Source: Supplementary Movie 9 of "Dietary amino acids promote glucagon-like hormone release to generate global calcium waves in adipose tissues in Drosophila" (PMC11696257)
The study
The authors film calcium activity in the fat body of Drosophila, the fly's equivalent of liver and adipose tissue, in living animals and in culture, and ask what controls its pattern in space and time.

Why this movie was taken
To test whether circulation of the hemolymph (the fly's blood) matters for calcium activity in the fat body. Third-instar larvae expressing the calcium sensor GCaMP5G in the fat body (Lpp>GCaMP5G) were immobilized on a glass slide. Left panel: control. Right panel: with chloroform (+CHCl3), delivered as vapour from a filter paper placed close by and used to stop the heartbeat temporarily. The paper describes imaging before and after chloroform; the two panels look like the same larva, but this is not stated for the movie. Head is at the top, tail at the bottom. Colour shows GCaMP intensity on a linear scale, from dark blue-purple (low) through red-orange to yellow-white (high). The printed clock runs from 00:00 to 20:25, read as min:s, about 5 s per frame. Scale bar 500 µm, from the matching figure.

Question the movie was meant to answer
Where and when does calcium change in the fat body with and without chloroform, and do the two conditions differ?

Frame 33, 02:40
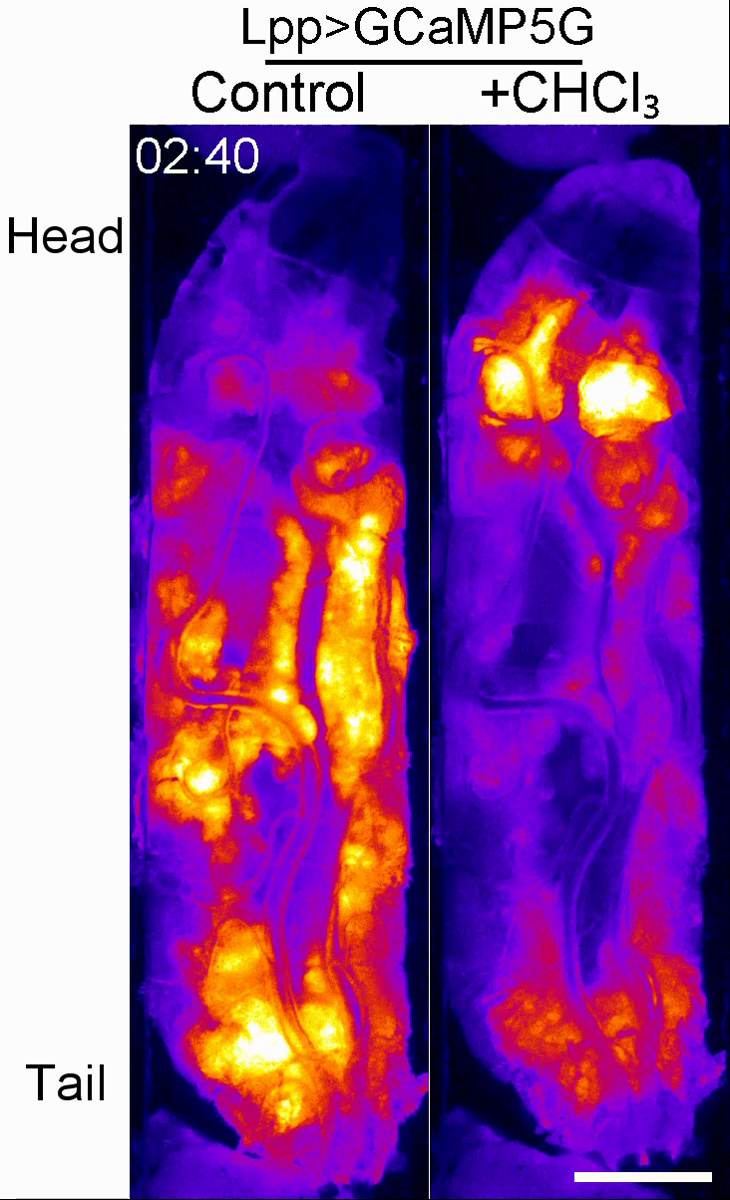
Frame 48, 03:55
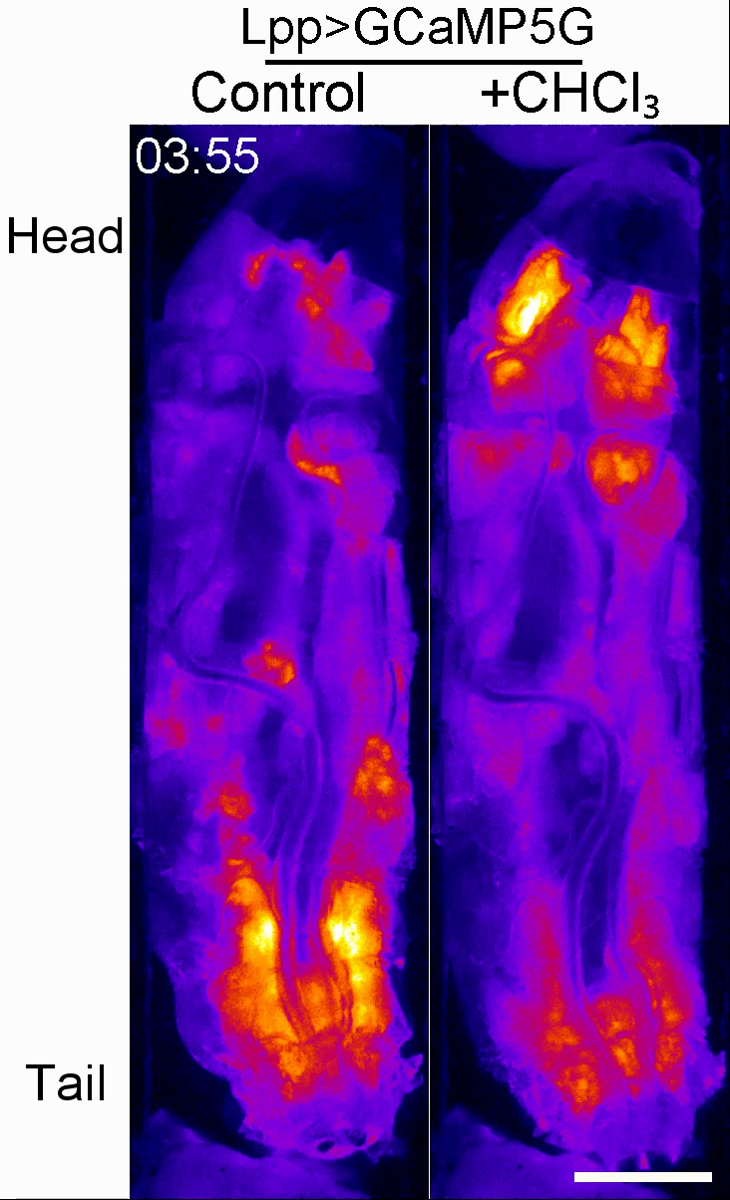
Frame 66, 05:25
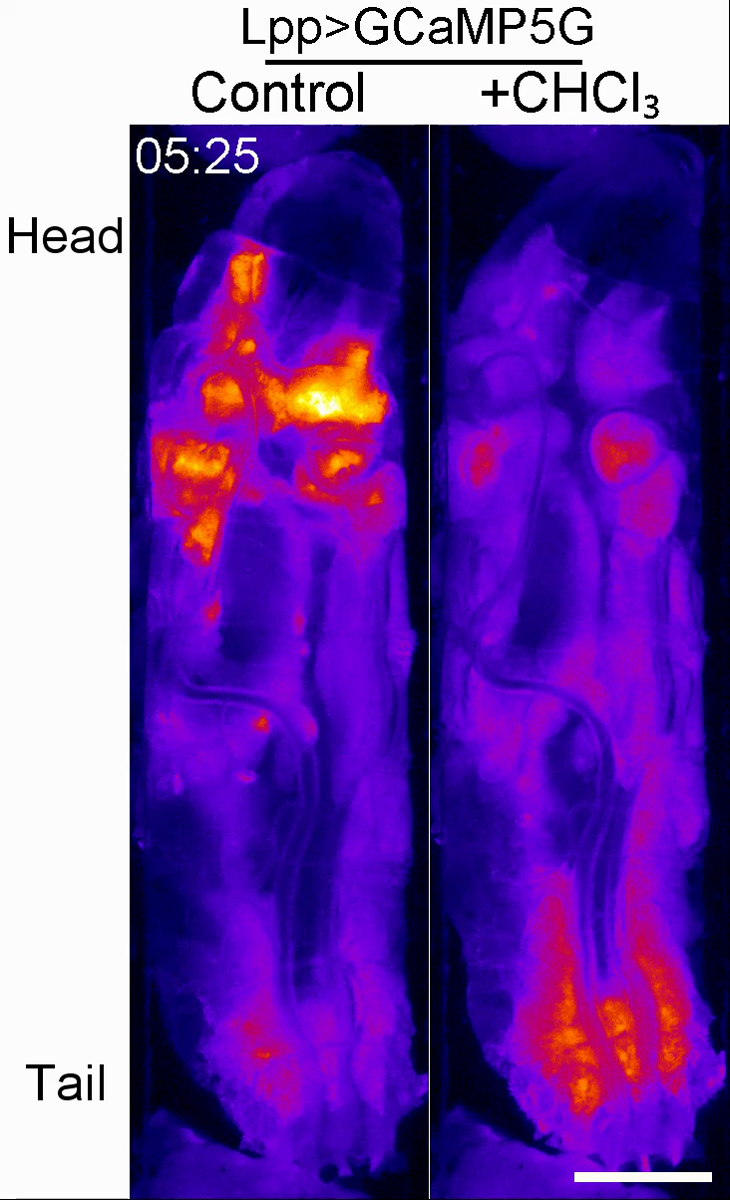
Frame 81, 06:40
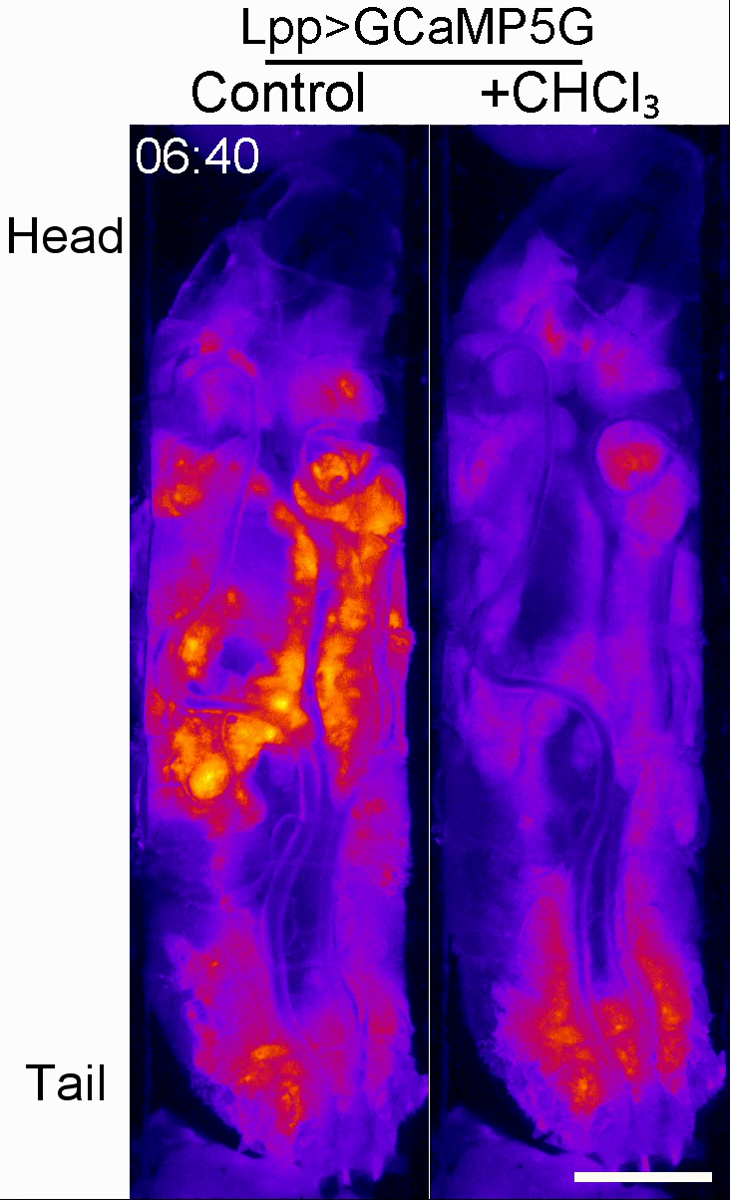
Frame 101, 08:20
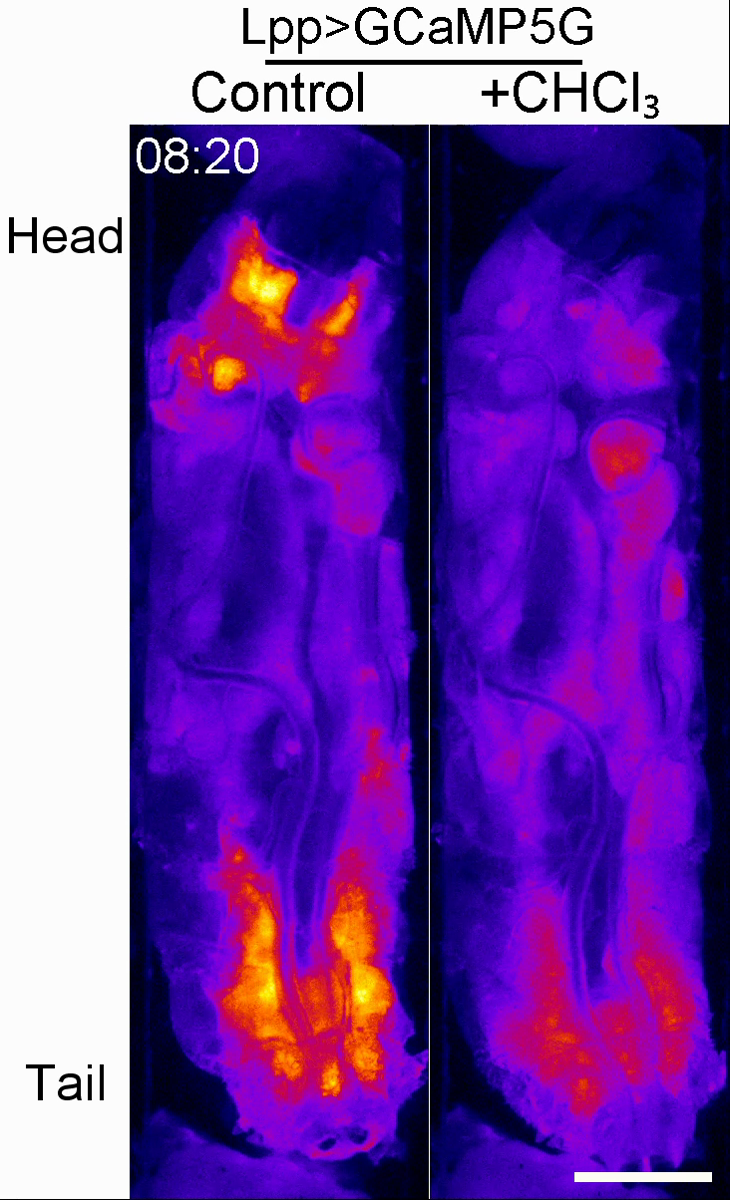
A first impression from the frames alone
Head restarts track tail activation, including the unusually early fifth start. Seen: new head foci appear near 03:30, 08:05, 12:15 and 14:40, each while the tail lobes are at or near peak activity. The fourth episode lights the tail early (about 14:35), and the fifth head start is also early. The fifth episode fits less well: the tail peaks near 17:30 and the head restarts near 18:35. The lag is therefore about 0-60 s, while the start intervals range from 2.5 to 4.5 min. The notes explain the irregular intervals only by recovery plus trigger timing. Known: the dorsal heart takes in hemolymph mostly at the rear and ejects it near the head. Inference: the rhythm may be a body-scale loop. Calcium travels tailward through the fat body, active tail cells release a factor or alter the hemolymph, and the heart returns it to the head to trigger the next episode. Stopping the heart would then remove the return path and so the head-tip starts, as seen with chloroform. With five restarts this could still be coincidence or shared recovery times.

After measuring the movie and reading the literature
Tail activity not needed for head calcium restarts
In one fly larva, calcium waves in the fat usually restart at the head while the tail is still lit (4 of 5 times), but the overlap is no better than chance, fails for 3 of 4 restarts in two other control larvae, and is absent for 2 of 3 head flares under chloroform, so a tail-to-head trigger is not supported.

A fly larva's fat body lights up in calcium waves that start at the head and sweep to the tail. The first reader saw new head foci appear while the tail was still bright and proposed a loop: active tail cells release something, the heart carries it forward, and the head fires again.

What cannot be settled comes first. Only tail ablation or activation, or many more cycles, would test the cause, and no movie offers that. The one predictive test I could run is undecided: tail onset predicts the next head start with a slightly smaller absolute error than time since the last start (46-52 against 64-65 s), but with larger relative scatter, and one short cycle drives the link.

The described timing is mostly there. In the control panel 4 of 5 restarts fall during tail activity; the fifth comes with the tail at a fifth of its maximum. But the tail is active for about half the recording, and sliding the head starts along the tail trace gives as much overlap 22-40% of the time.

It does not repeat consistently. In two other control larvae (Movies 1 and 6), 3 of 4 restarts come with the tail at 30% of maximum or less however onset is defined. The fourth, in Movie 1, overlaps a bright tail if onset is scored early and not if scored late; an Inx2-knockdown larva gives one low and one definition-dependent case.

The chloroform panel speaks most directly. The reader expected head starts to vanish. Instead 2 of 3 head flares occur with no tail event: over 600 of 1,015 head blocks rise and 0 of 840 tail blocks do, while the same measure finds 680 tail blocks in the first flare. That first flare does follow a tail rise. The flares are slow, begin toward the rear of the head lobes, and chloroform may act beyond the heart, so they may not be the normal event. The paper reports this head periodicity itself (Fig. 4C).

The best-supported reading is ordinary: a head-side source restarts each wave, and the lit tail is the end of the previous one. That the source is pulsed AKH is the authors' inference; they saw no rhythm in the AKH cells, so fat-cell recovery could set the pace. The nearest published feedback, PMC13376891, is slow, inhibitory and not tail-specific.

Verdict: timing partly confirmed in one larva; necessity of the tail contradicted by five of seven restarts or flares outside this panel (3 of 4 control, 2 of 3 chloroform); a weaker modulating role untested.

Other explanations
R1. Tail activity triggers the next head start through the heart (first reader), about 5%. For: 4 of 5 overlaps; smaller absolute prediction error (46-52 against 64-65 s); the early fourth tail activation followed by an early restart; chloroform flare 1 after a tail rise. Against: chance-level overlap; 3 of 4 control restarts elsewhere with a quiet tail; 2 of 3 chloroform flares with a flat tail. The paper's bead speeds (about 250 µm/s tailward, nearly 10,000 µm/s in the heart) imply return within seconds, so minutes-long variable lags need a further slow step.

R2. Fat-cell recovery or high sensitivity at the head under steadier AKH sets the pace. This is a version of the head-source explanation (roughly 30% within it). For: isolated fat oscillates under constant AKH with an intrinsic period of about 200 s according to the paper; a reviewer raised desensitisation. Against: authors report no desensitisation at physiological doses. Not separable here.

R3. Whole-body fat-to-AKH-cell feedback that modulates timing but is not tail-specific, about 10%. For: a slow negative feedback is published (PMC13376891). Against: it inhibits, and was shown for starvation; no minute-scale rhythm in the passages read.

R4. Movement, onset-definition or display artefact produces the apparent timing, about 5%. Definition does matter for Movie 1 and Inx2 second restarts; the foci themselves are real and propagate.

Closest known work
PMC11696257 (source, opened) is the nearest: same movie and waves, and it already reports head periodicity persisting under heart arrest, the main evidence against the loop. It does not measure tail-to-head timing.
PMC11213180 (preprint, passages opened): same data, pulsatile AKH stated more firmly.
PMC13376891 (passages opened): AKH action on fat promotes branched-chain amino acid breakdown, which restrains AKH secretion. Same: fat-to-AKH-cell feedback. Differs: negative, starvation-linked, not tail-specific, no calcium waves.
PMC13312922 (abstract only): tumour Upd induces Akh; not fat tail, not minutes.
Left as new: only the negative timing measurement, which is small.

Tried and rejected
Onsets at 10%, 25% and 50% and two thresholds. My first scoring of Movie 1 used head peaks split by movement and 50% onsets only; rescoring shows its second restart overlaps the tail at 10% and 25%, so I no longer claim that all restarts there are tail-quiet. Transit-interval correlation: permutation p 0.17-0.25, unstable without the short cycle. Leave-one-out prediction mildly favours the tail; too few cycles. The circular-shift null is weak with 5 events. Free-behaving movies were not opened; no movie allows tail ablation or activation to be tested.

